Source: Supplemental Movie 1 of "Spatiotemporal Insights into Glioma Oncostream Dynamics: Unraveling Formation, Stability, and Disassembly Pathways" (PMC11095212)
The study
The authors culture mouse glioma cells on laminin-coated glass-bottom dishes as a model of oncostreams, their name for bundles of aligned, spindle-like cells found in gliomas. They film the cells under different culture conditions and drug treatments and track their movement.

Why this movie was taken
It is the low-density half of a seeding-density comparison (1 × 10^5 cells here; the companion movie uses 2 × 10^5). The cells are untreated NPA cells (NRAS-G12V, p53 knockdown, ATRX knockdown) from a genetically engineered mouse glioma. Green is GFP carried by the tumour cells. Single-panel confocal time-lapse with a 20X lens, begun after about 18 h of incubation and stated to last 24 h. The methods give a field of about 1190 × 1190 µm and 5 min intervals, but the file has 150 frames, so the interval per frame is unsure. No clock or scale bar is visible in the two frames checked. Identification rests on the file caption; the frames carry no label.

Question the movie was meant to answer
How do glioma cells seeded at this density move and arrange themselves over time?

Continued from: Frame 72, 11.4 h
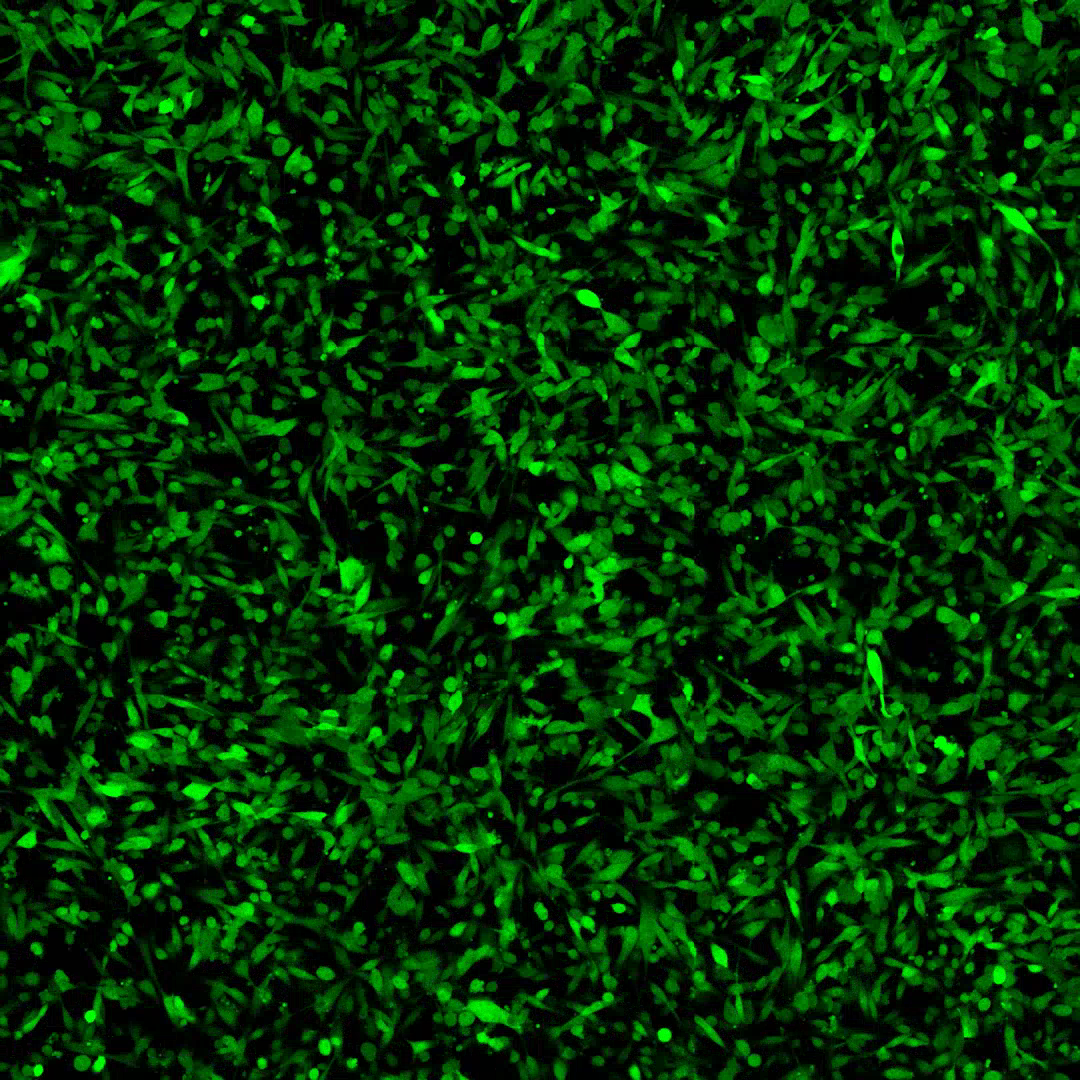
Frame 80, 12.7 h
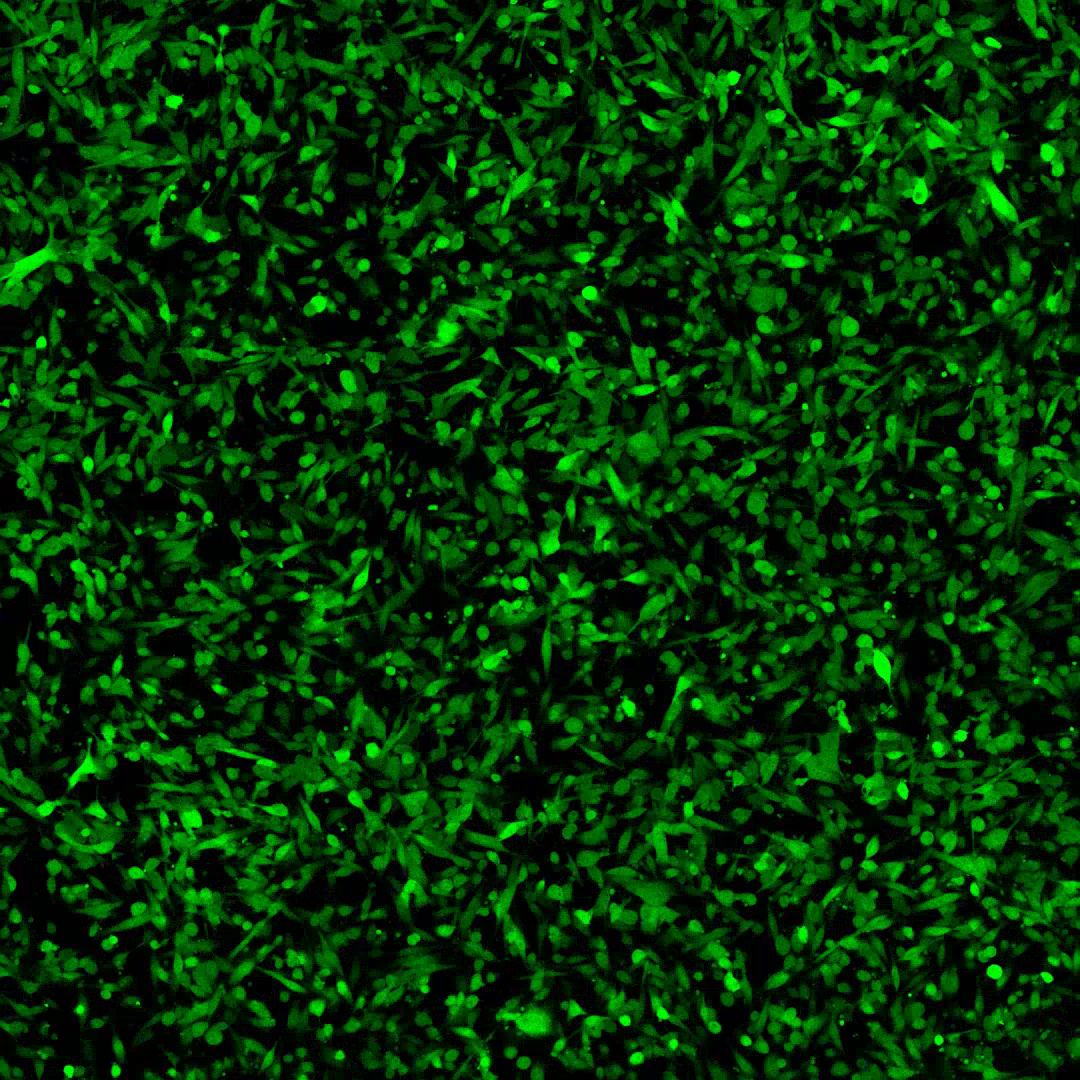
The glioma cells are still pulling in and re-extending processes, and some divide, while the population stays locally mixed. The small steep group below and left of centre has broken up again by 12.7 h, and gaps remain, so recovered alignment does not last.

Two bright cells show that losing a tail need not mean advancing. The former multi-armed cell withdraws its long process by about 12 h, yet its body barely moves. Near the upper-right edge, the bright cell's long process also shortens as its body thickens and shifts slightly inward. Myosin contraction and integrin release probably drive both retractions.

Further inward from that cell, a spindle with a GFP-free cavity shortens from about 11.9 h and rounds while travelling tens of micrometres. Rounding here therefore does not mean immobility. The cavity may be a vacuole or engulfed cell; Ras-driven macropinocytosis is one possible source, untested here.

The pointed bulky cell is compact and round again, without visible division. Elsewhere two ordinary-sized round cells each split into two similar halves, near the bottom edge at 11.8 h and in the upper left at 12.2 h: rounding often does end in mitosis.

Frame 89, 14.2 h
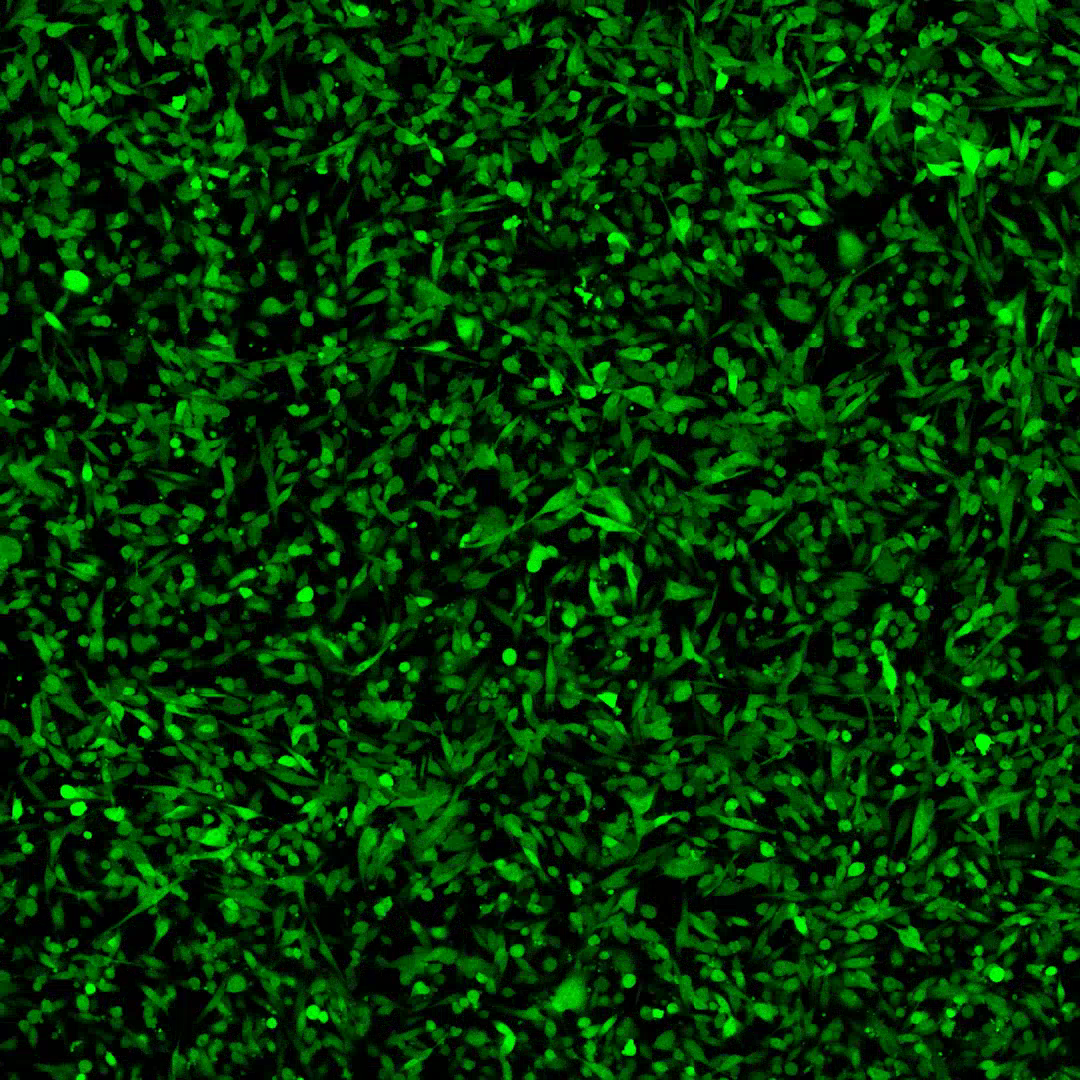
The cells differ sharply in how firmly they hold position and in how rounding ends, so alignment forms locally but does not spread. Just beyond the field's centre, diagonal spindles gather from about 13.5 h, but by 14.2 h long cells there meet in an arch with diverging axes. Below them, one thin, steep spindle keeps its place and direction throughout while its neighbours change. A polarised shape therefore need not mean migration: balanced traction at both ends may hold this cell, and its fixed axis has not organised those around it.

The bulky cell that had become compact stays round until 13.9 h, then collapses by 14.0 h into an irregular body with lobes and separate fragments. This fits apoptosis, in which caspase-driven actomyosin contraction breaks up the cell, although no death marker is present. Left of centre, other round cells end differently: two split into even pairs at 13.0 and 13.5 h, clear divisions. A lobed bright cell near the steep spindle rounds by 13.5 h and becomes pointed again.

Near the upper-right edge, the bright tapered cell moves further inward and meets the cavity-bearing cell, so their combined outline looks multi-armed. The former multi-armed cell lengthens and regrows a thin process nearly in place.

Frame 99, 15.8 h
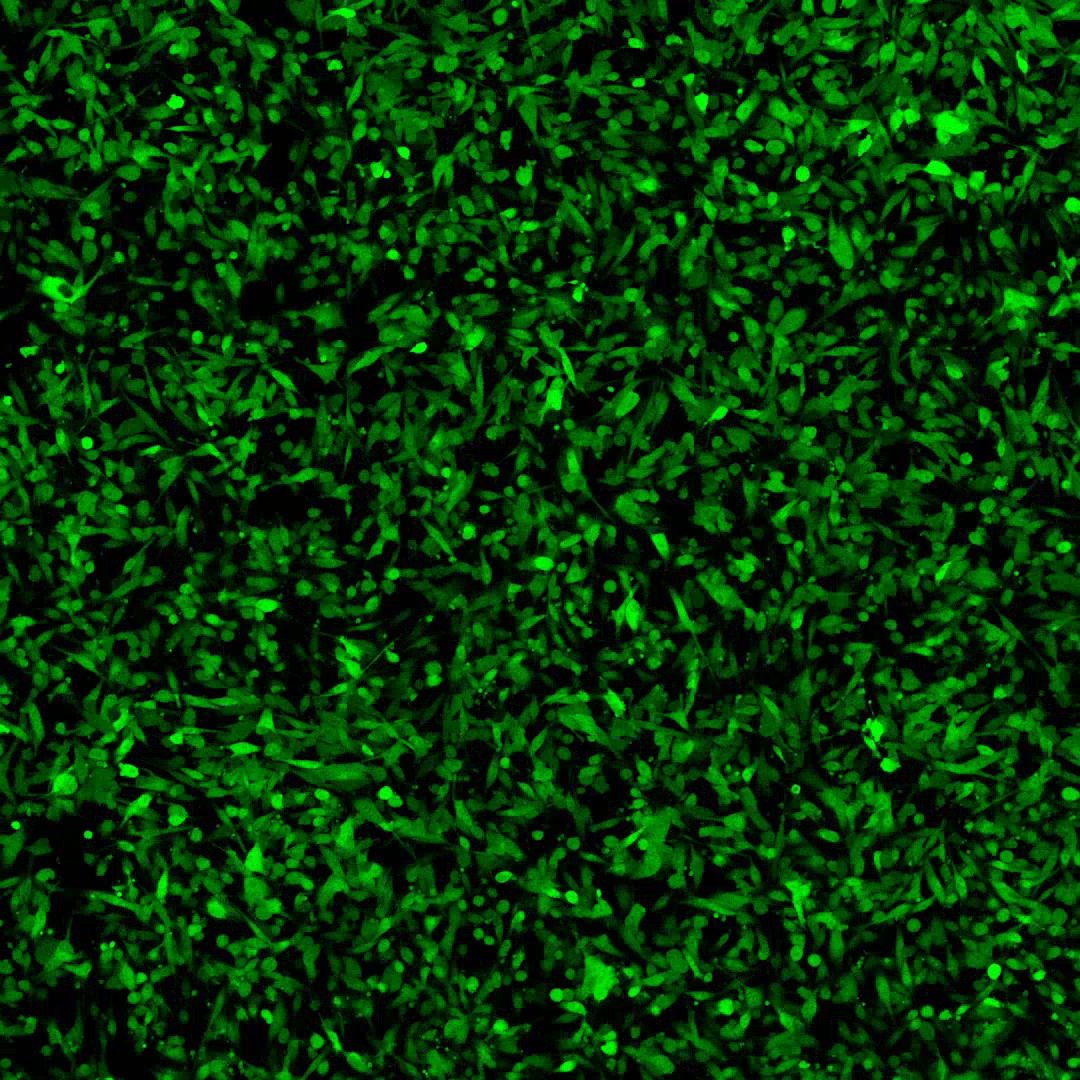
The glioma cells redistribute space and dissolve local order without building a stream. The arch just beyond the field's centre persists to 14.7 h but is gone by 15.3 h, replaced by shorter cells at mixed angles. A gap in the upper right fills with cells while another opens near the lower left; across the field, gap area shrinks only slightly, so crawling probably moves free space around faster than cells close it. Above the new gap, several shallow-angled spindles lie side by side, so short-range order coexists with this turnover.

Near the upper-right edge, the two bright cells lie against each other with several arms at 14.3-15.0 h, then part by 15.3 h and each thickens and compacts; neither divides. Near the left edge, a bright round cell spreads and extends arms in place, showing a GFP-free cavity by 15.8 h. It clearly re-adhered, but whether the cavity is a vacuole, an engulfed cell or an opening between curled arms is unclear.

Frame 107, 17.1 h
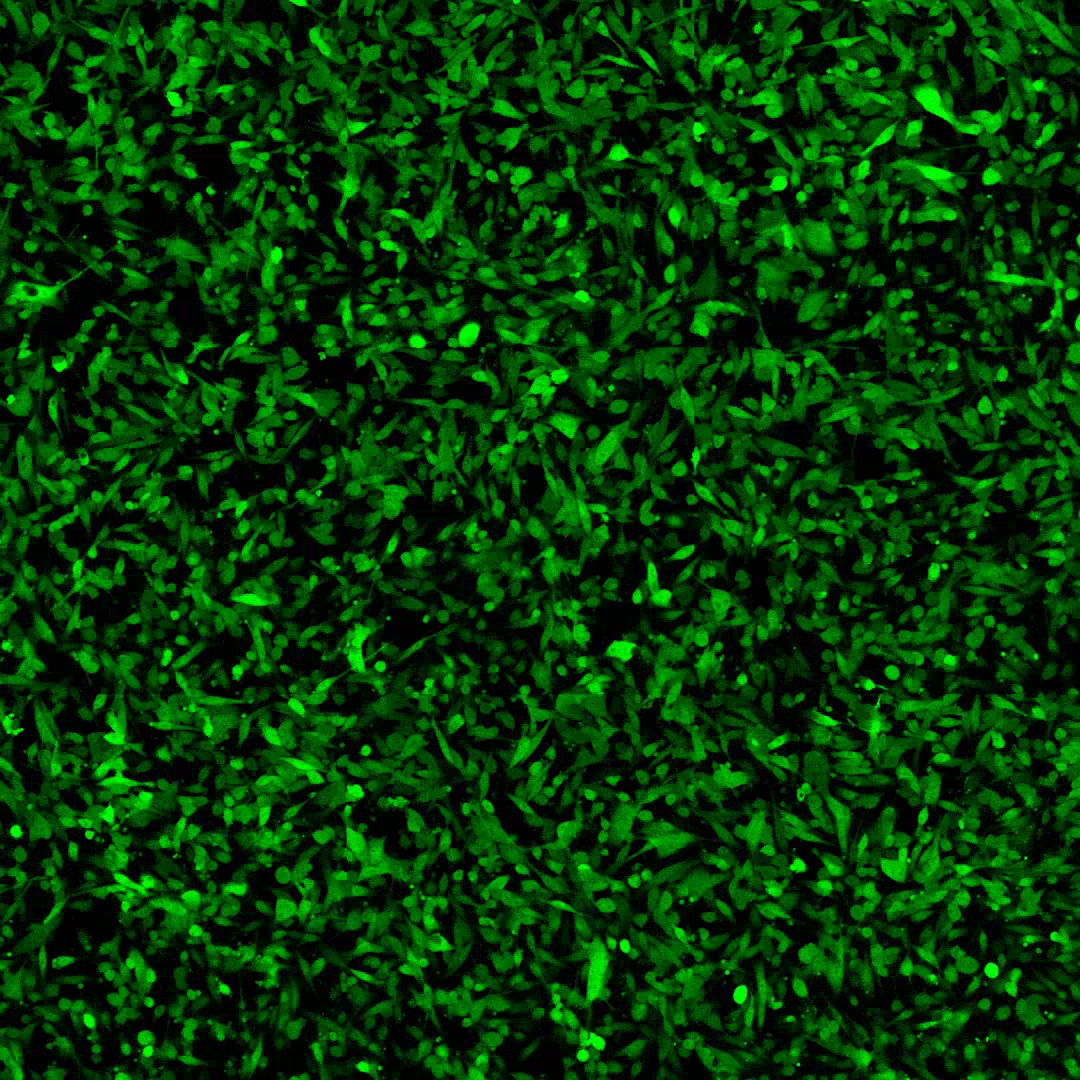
The glioma cells have dispersed another aligned patch while re-polarising one by one, so local order still fails to grow into a stream. The shallow-angled spindles toward the lower left thin out from about 16.3 h, and by 16.9-17.1 h the cells just inward of them include spindles leaning in opposing directions. The nearby gap narrows as cells enter, while other gaps remain.

Near the upper-right edge, the compacted bright body stretches into a tapered spindle by 16.6-17.1 h, while a broad bright cell below it at the right edge narrows into a long band by 16.4 h. Below centre, a bright lobed cell does the opposite, shrinking from a steep, elongated shape to a compact polygon between 16.6 and 16.9 h, probably by myosin contraction.

The cavity-bearing cell shifts toward the left edge, trailing a long process. Its cavity persists as its arms rearrange, favouring a vacuole or engulfed cell over an opening between curled arms.

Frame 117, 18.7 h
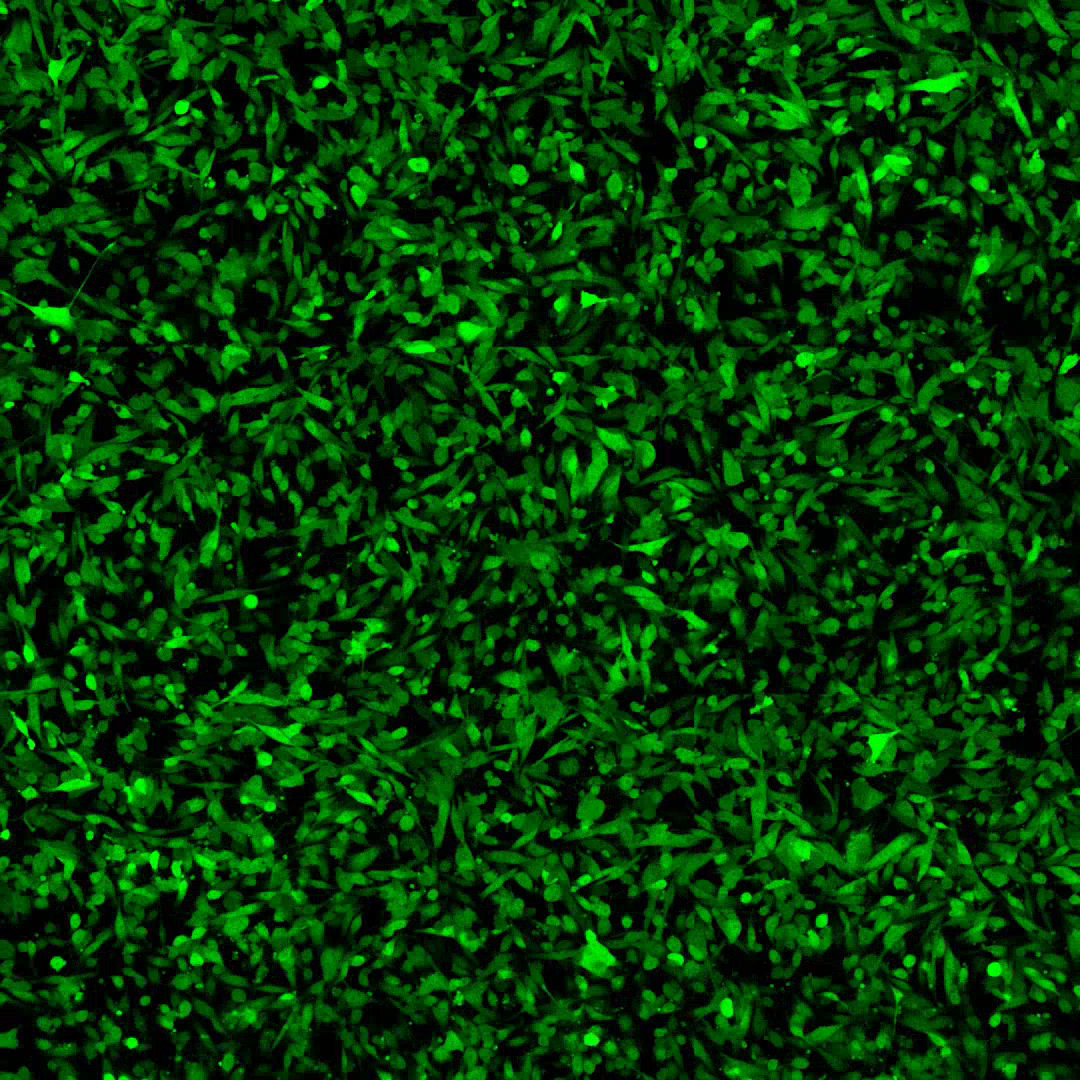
The glioma cells have rebuilt a patch of shared orientation, again without extending it into a continuous stream. Toward the lower left, shallow-angled spindles gather side by side by 17.9 h, hold together to about 18.2 h and partly persist at 18.7 h beside cells on other axes. Crowding and flank contact probably favour this packing, while continued crawling limits its reach.

Just above that patch, a bright, elongated cell shortens into an oval, becomes round by 18.2 h and stays round, nearly in place, to 18.7 h. This fits mitotic rounding, but no division is visible, and weakened adhesion is possible. Near the bottom edge, a broad, elongated cell shortens into a compact body between 17.9 and 18.2 h, probably by actomyosin contraction, with little travel.

Near the upper-right edge, the bright spindle spreads, then re-elongates on a different axis by 18.2 h. The cell by the left edge now has two long processes but no visible cavity, so the earlier preference for a lasting vacuole or engulfed cell weakens.

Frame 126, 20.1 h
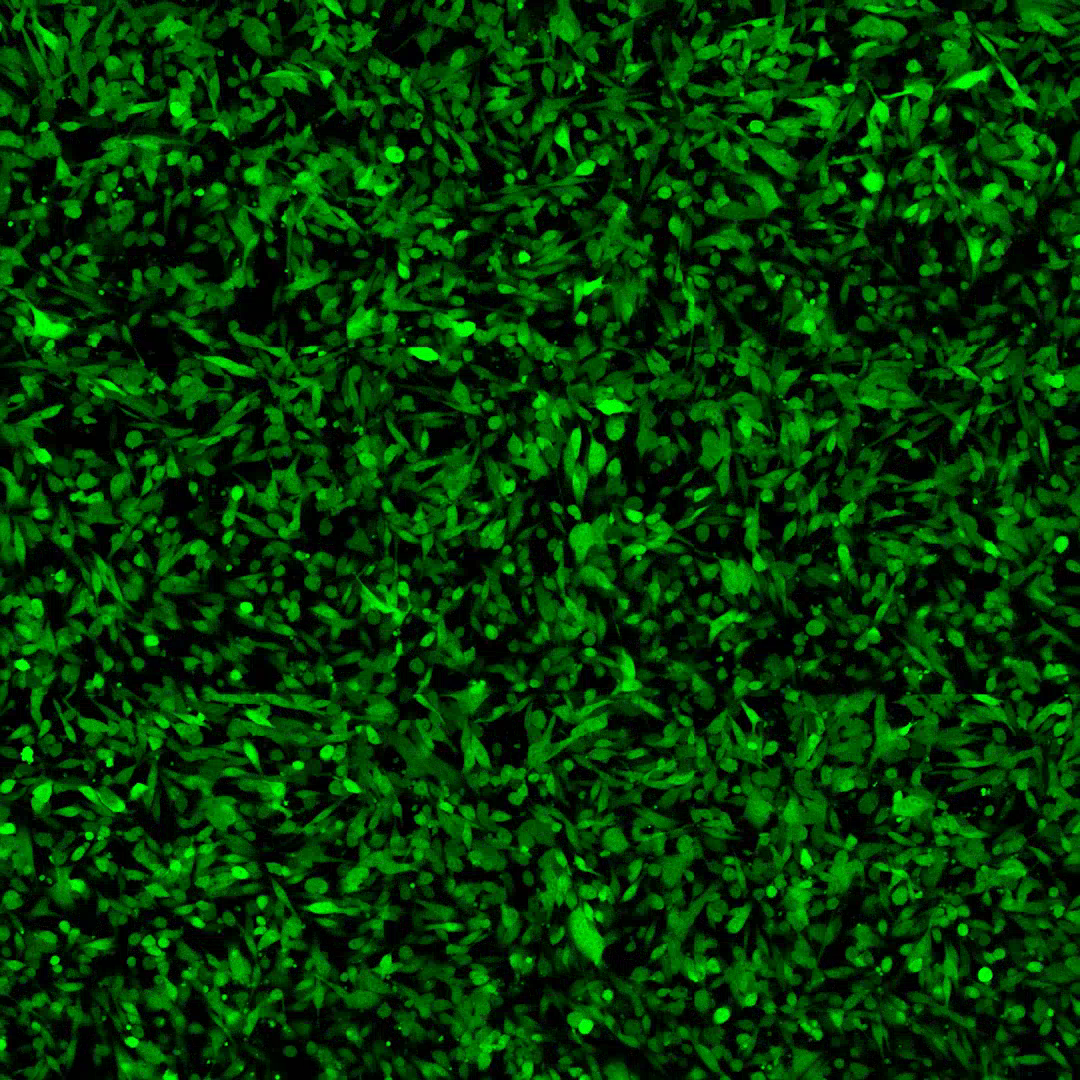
The glioma cells have let one shallow-angled patch decay and built a similar one, so alignment keeps recurring in this region without a lasting stream. Toward the lower left, the spindles lose their clear parallel packing by 19.0-19.2 h, and by 20.0-20.1 h a thin band of long, shallow spindles borders a gap. At the field's centre a separate, steep patch forms by 19.8-20.1 h. Flank contact probably favours both, but they may contain different cells from earlier patches.

The cell by the left edge withdraws one long process by 19.0 h and keeps the other, thinner one, staying nearly in place; its GFP-free cavity is visible again at 19.7-20.0 h. A returning hole fits a vacuole or engulfed cell moving in and out of the focal plane, or repeated filling and emptying. Above the aligned region, a lobed bright cell or cluster fans out pointed arms by 20.0 h, while the compacted cell near the bottom edge lengthens again, so its contraction was reversible.

The round cell above the patch becomes oval at 19.0 h and two-lobed at 19.2 h, then appears as one compact body that turns oval by 20.0-20.1 h. Division with one daughter lost to view is possible, as is brief overlap with a neighbour.

